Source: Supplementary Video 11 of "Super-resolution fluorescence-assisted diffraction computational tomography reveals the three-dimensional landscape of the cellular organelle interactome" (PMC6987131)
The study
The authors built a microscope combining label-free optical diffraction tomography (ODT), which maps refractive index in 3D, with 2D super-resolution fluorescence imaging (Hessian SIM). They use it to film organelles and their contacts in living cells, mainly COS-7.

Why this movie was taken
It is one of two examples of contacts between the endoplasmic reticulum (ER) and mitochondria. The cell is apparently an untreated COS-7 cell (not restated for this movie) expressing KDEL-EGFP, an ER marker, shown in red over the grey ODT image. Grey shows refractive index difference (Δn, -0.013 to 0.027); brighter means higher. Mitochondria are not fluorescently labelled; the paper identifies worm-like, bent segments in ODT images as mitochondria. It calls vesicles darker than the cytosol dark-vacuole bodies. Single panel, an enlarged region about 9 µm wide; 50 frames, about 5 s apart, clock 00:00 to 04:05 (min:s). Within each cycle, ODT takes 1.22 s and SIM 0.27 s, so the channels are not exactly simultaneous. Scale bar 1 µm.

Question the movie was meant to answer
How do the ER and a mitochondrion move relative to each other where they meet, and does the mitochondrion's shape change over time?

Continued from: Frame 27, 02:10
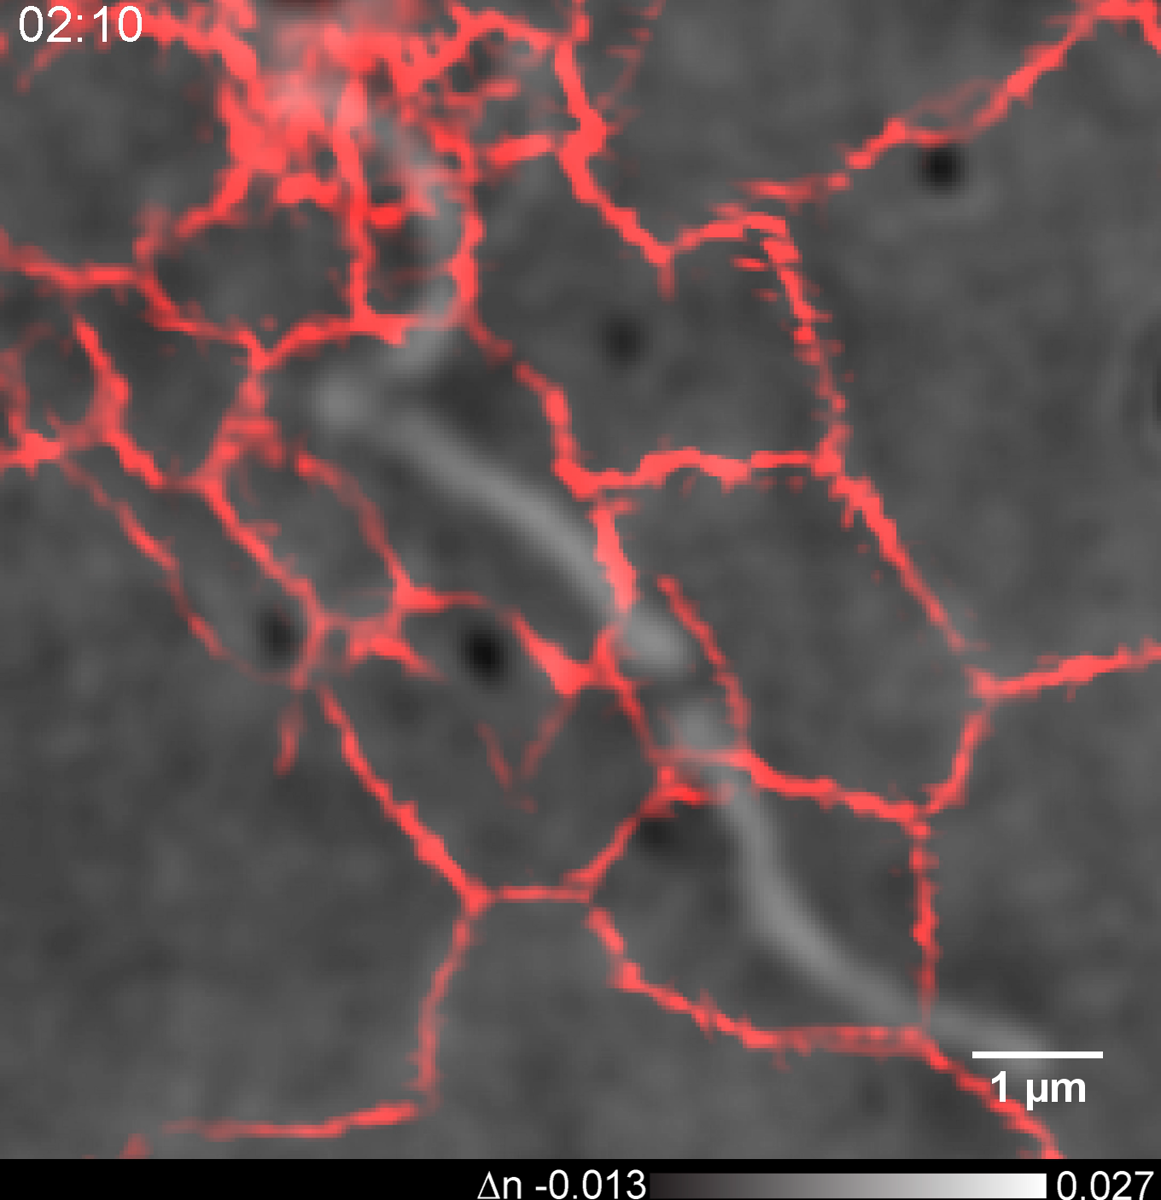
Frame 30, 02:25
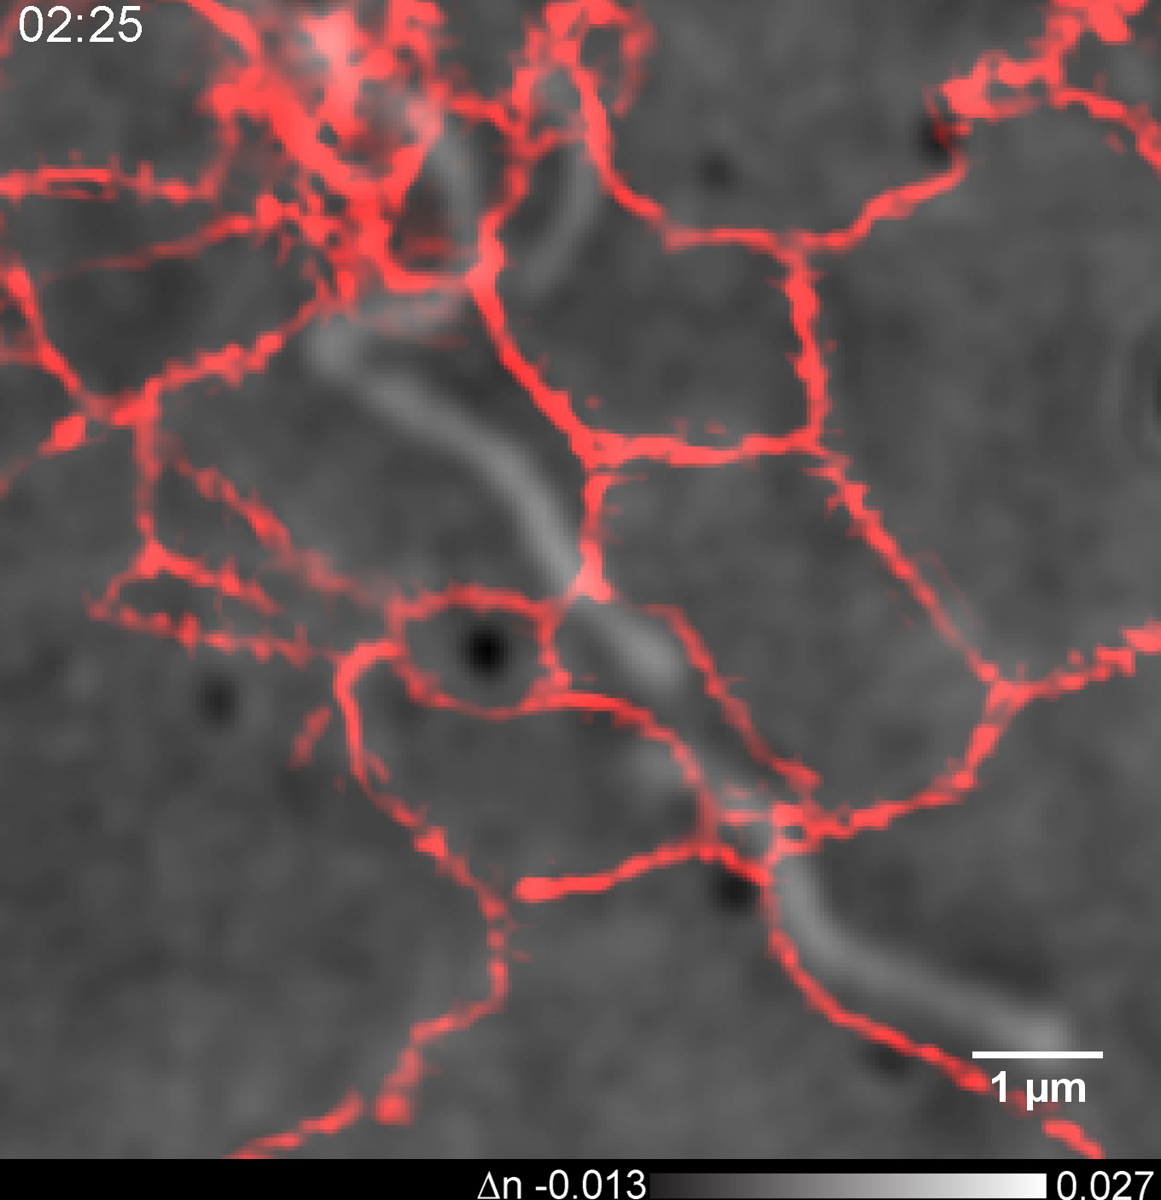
The two mitochondrial shafts part again after meeting almost tip to tip, so that meeting has not led to visible fusion. The upper tip stays nearly in place, while the lower shaft's end withdraws, leaving about 1 µm of cytoplasm between them by 02:20. By 02:25 a fainter upper part of the lower shaft again reaches to within about half a micrometre of the tip, so part of the change may be focus. The ER keeps a broad foot on the upper shaft within a micrometre of its tip, the most lasting contact, although by 02:20 its extension across the shaft is reduced.

At the other ER-rich site, the sharp bend shifts about 0.4 µm while an ER junction stays at the arm's upper corner and a tubule follows the arm. This supports tethering of a folded mitochondrion. From 02:15 a second curved segment lies nearby, and a faint band links it to the same corner at 02:15 and 02:20. It is probably a side arm, giving the mitochondrion three arms, although a neighbour touching it is possible.

Around the lower shaft, an ER polygon collapses by 02:20, leaving one tubule roughly parallel to it. The adjacent dark-vacuole body moves about 0.7 µm with the shifting ER junction, suggesting ER coupling or shared drag.

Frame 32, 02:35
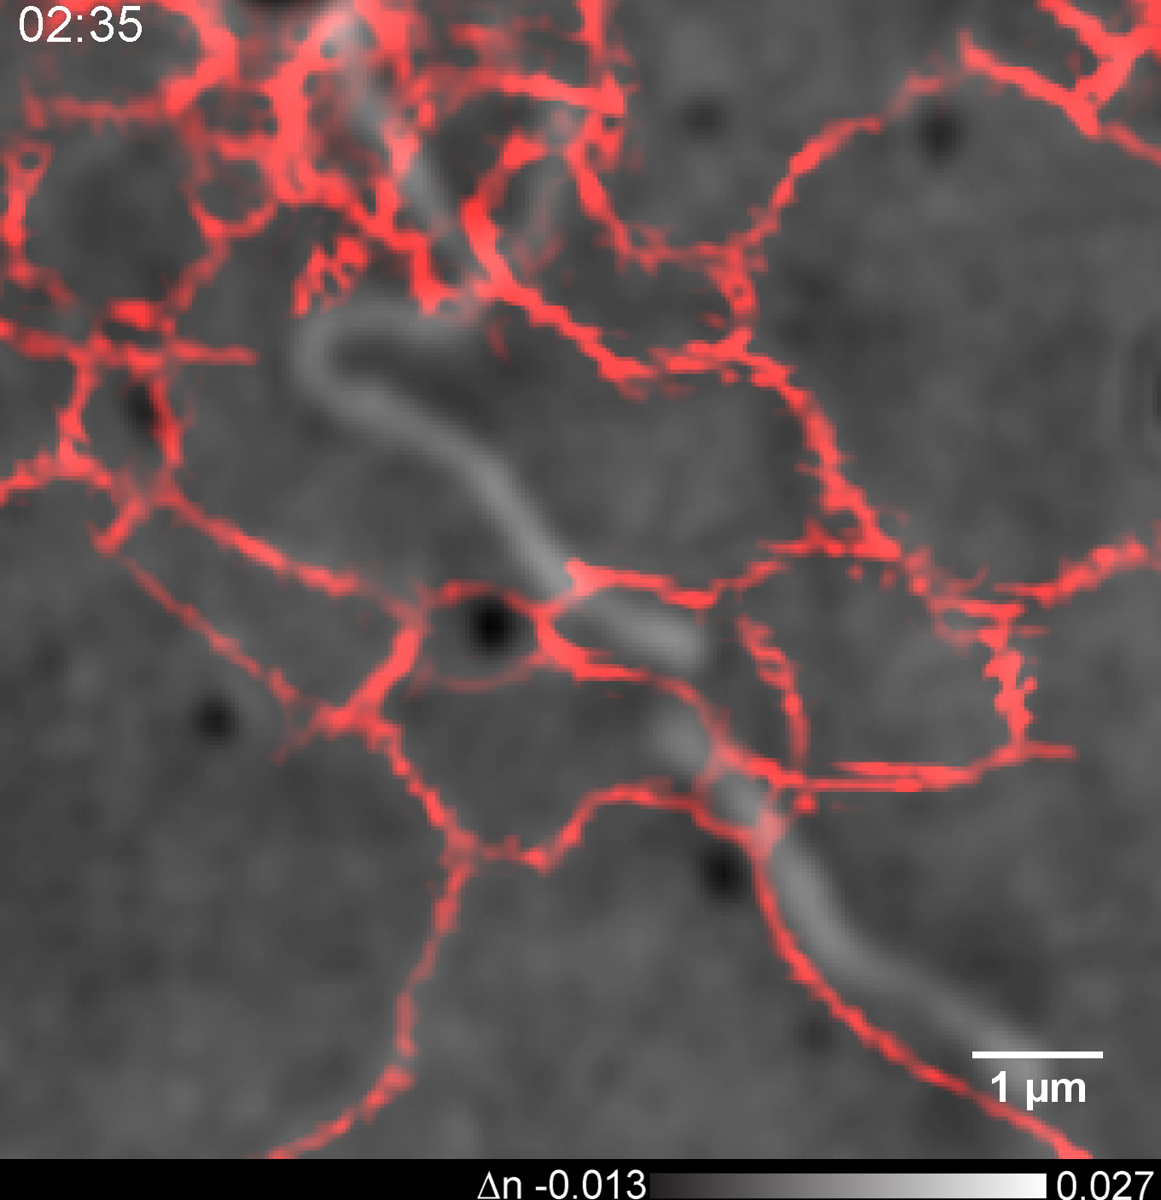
The two mitochondria keep their ER contacts while much of the ER network around them is rebuilt. The upper shaft's tip advances about 0.2 µm, yet the ER foot behind it hardly moves. By 02:35 the tubule that fed this foot from above is gone, and the foot joins a tubule running sideways instead. A contact that survives this rewiring is probably tethered, though the tip's advance past it suggests bending or sliding at the contact.

At the other site, the mitochondrion's sharp bend relaxes into a smooth hairpin, strengthening the case for one folded organelle. ER withdraws from the arm but keeps the junction where the arm meets the upper rod. The curved side arm also reaches this point, so mitochondrion and ER both branch there.

The lower shaft's upper part is clear again by 02:30, ending beside the upper tip, so the withdrawal I described was probably at least partly focus loss. The ends remain apart, with cytosol-level signal between them and no visible fusion.

Nearby, a free-ended ER tubule joins its neighbour by 02:30 and stays linked, consistent with ER membrane fusion.

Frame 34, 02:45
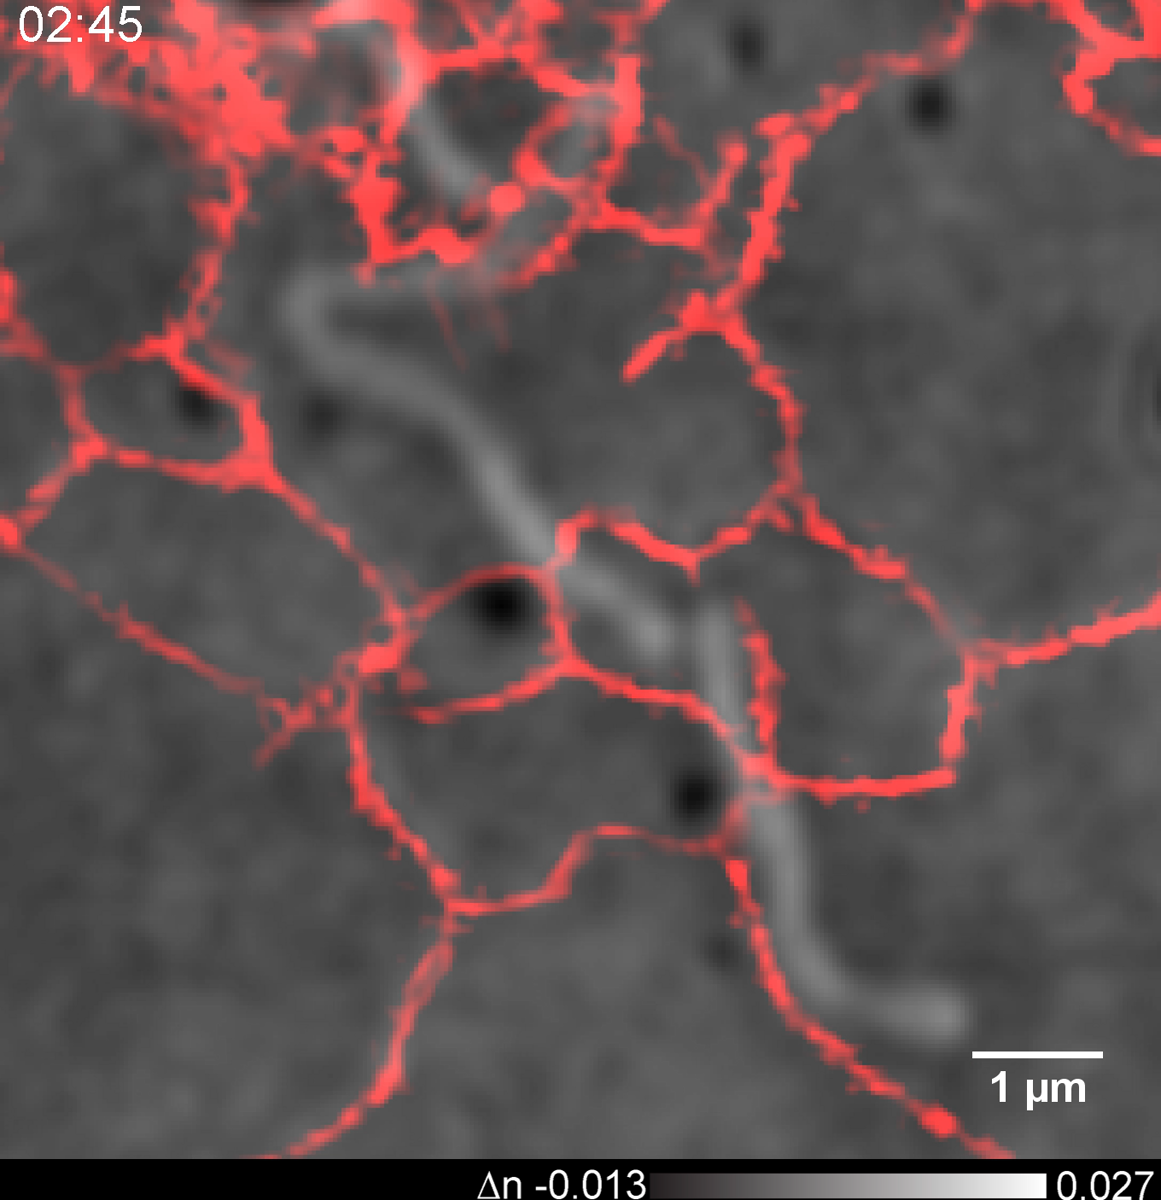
The two mitochondria make their closest approach yet, then begin to separate, so the contact is brief and shows no stable fusion. At 02:40 the shafts look like one thread with a sharp bend, but by 02:45 the upper tip has drawn back about 0.3 µm from its 02:35 position and the lower shaft's end stands beside it, a narrow gap away. Simple overlap would explain this; in other cells, transient "kiss-and-run" fusion looks similar, but matrix exchange cannot be seen here.

The lower mitochondrion slid toward its neighbour by nearly 1 µm while its trailing part bent sharply, keeping its length near 4 µm, which again fits motor-driven transport. The ER crossing stays roughly in place as the shaft slides through, while an ER tubule beside it shifts with the bend. The ER foot on the upper shaft persists although the surrounding polygon widens.

At the hairpin, an ER link is lost by 02:40, leaving a free-ended stub. Beneath the ER, the hairpin's arm meets both the upper rod and the side arm at one three-way junction, which supports a single branched mitochondrion, though overlap in projection could mimic it.

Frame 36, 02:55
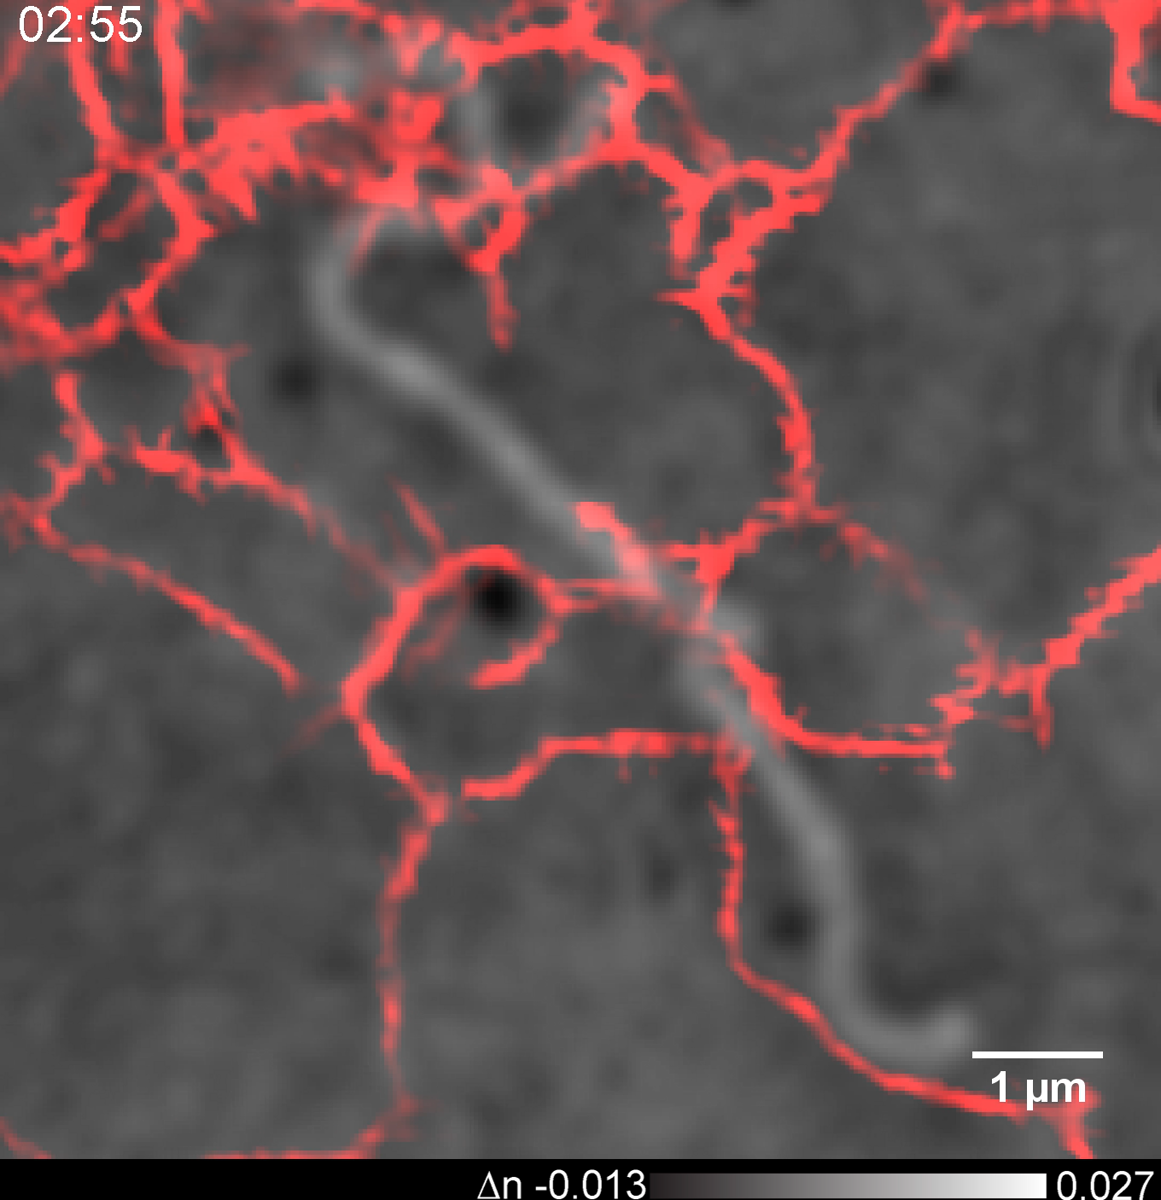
The two mitochondria slide past each other instead of visibly fusing. At 02:50 their ends again look like one sharply bent thread. By 02:55 the upper tip has advanced about 0.7 µm from its 02:45 position, while the lower shaft's end has drawn back about 0.4 µm and lies offset beside it. Repeated apposition followed by offset favours overlap, though a brief membrane fusion could be missed.

The ER foot changes from a crossing into a patch running along nearly a micrometre of the advancing shaft, after 02:50. This contact may spread or be dragged with the mitochondrion. A neighbouring ER link disappears as another reaches the tip.

The lower mitochondrion's trailing end stays almost fixed and curls into a hook while its middle bows sideways, consistent with compression against an anchor. An ER tubule re-curves to follow the hook's outer side, supporting coupling or a shared microtubule track. Farther up, the hairpin opens as its arm swings upright into dense ER, and beneath that ER it still meets the rod and side arm at the three-way junction.

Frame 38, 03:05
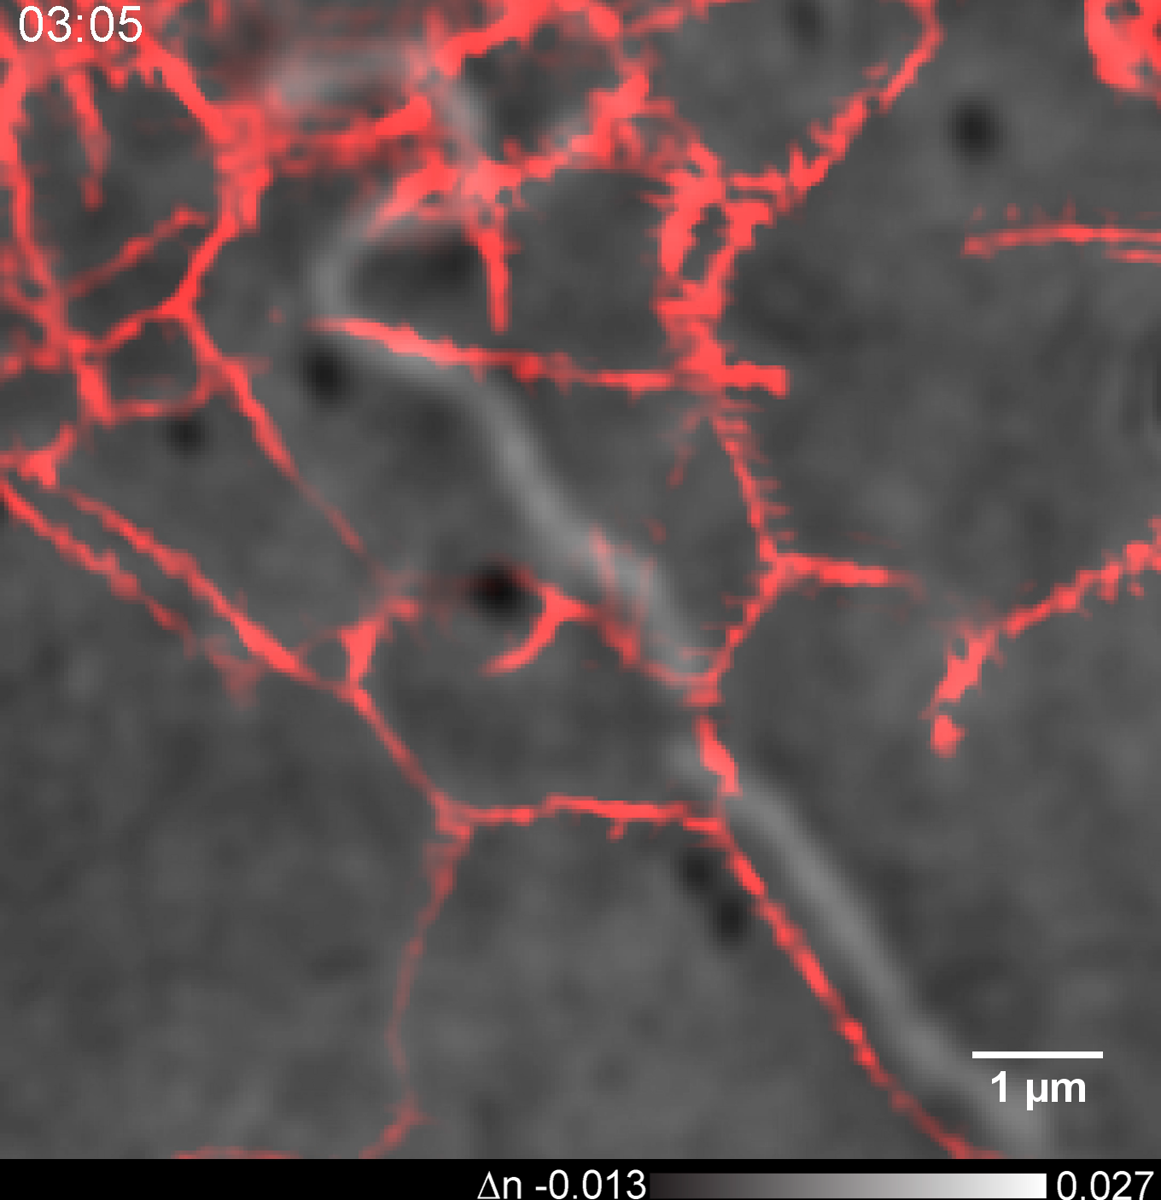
The lower mitochondrion straightens as its far end is carried outward, releasing the compression I inferred. Between 02:55 and 03:00 its hook unfolds and that end travels about 1 µm, while its upper end draws away from the neighbouring tip; motor pull or release of an anchor could do this. The ER tubule that followed the hook straightens with it and runs alongside, strengthening the case for coupling or a shared microtubule track. By 03:05 the far end reaches the edge of view and a faint upper end lies about half a micrometre from its neighbour, with an ER tubule spanning the gap. Fusion is still not visible.

The upper mitochondrion bows into an S. Its ER patch does not last: by 03:05 ER mainly flanks the shaft and meets its tip, so spreading contact was transient. By 03:00 a new ER tubule about 3 µm long reaches the hairpin's shoulder, then hugs almost 1 µm of the shaft, ending near a sharpened bend, perhaps a new contact.

The ER ring around the nearly stationary dark-vacuole body opens again.

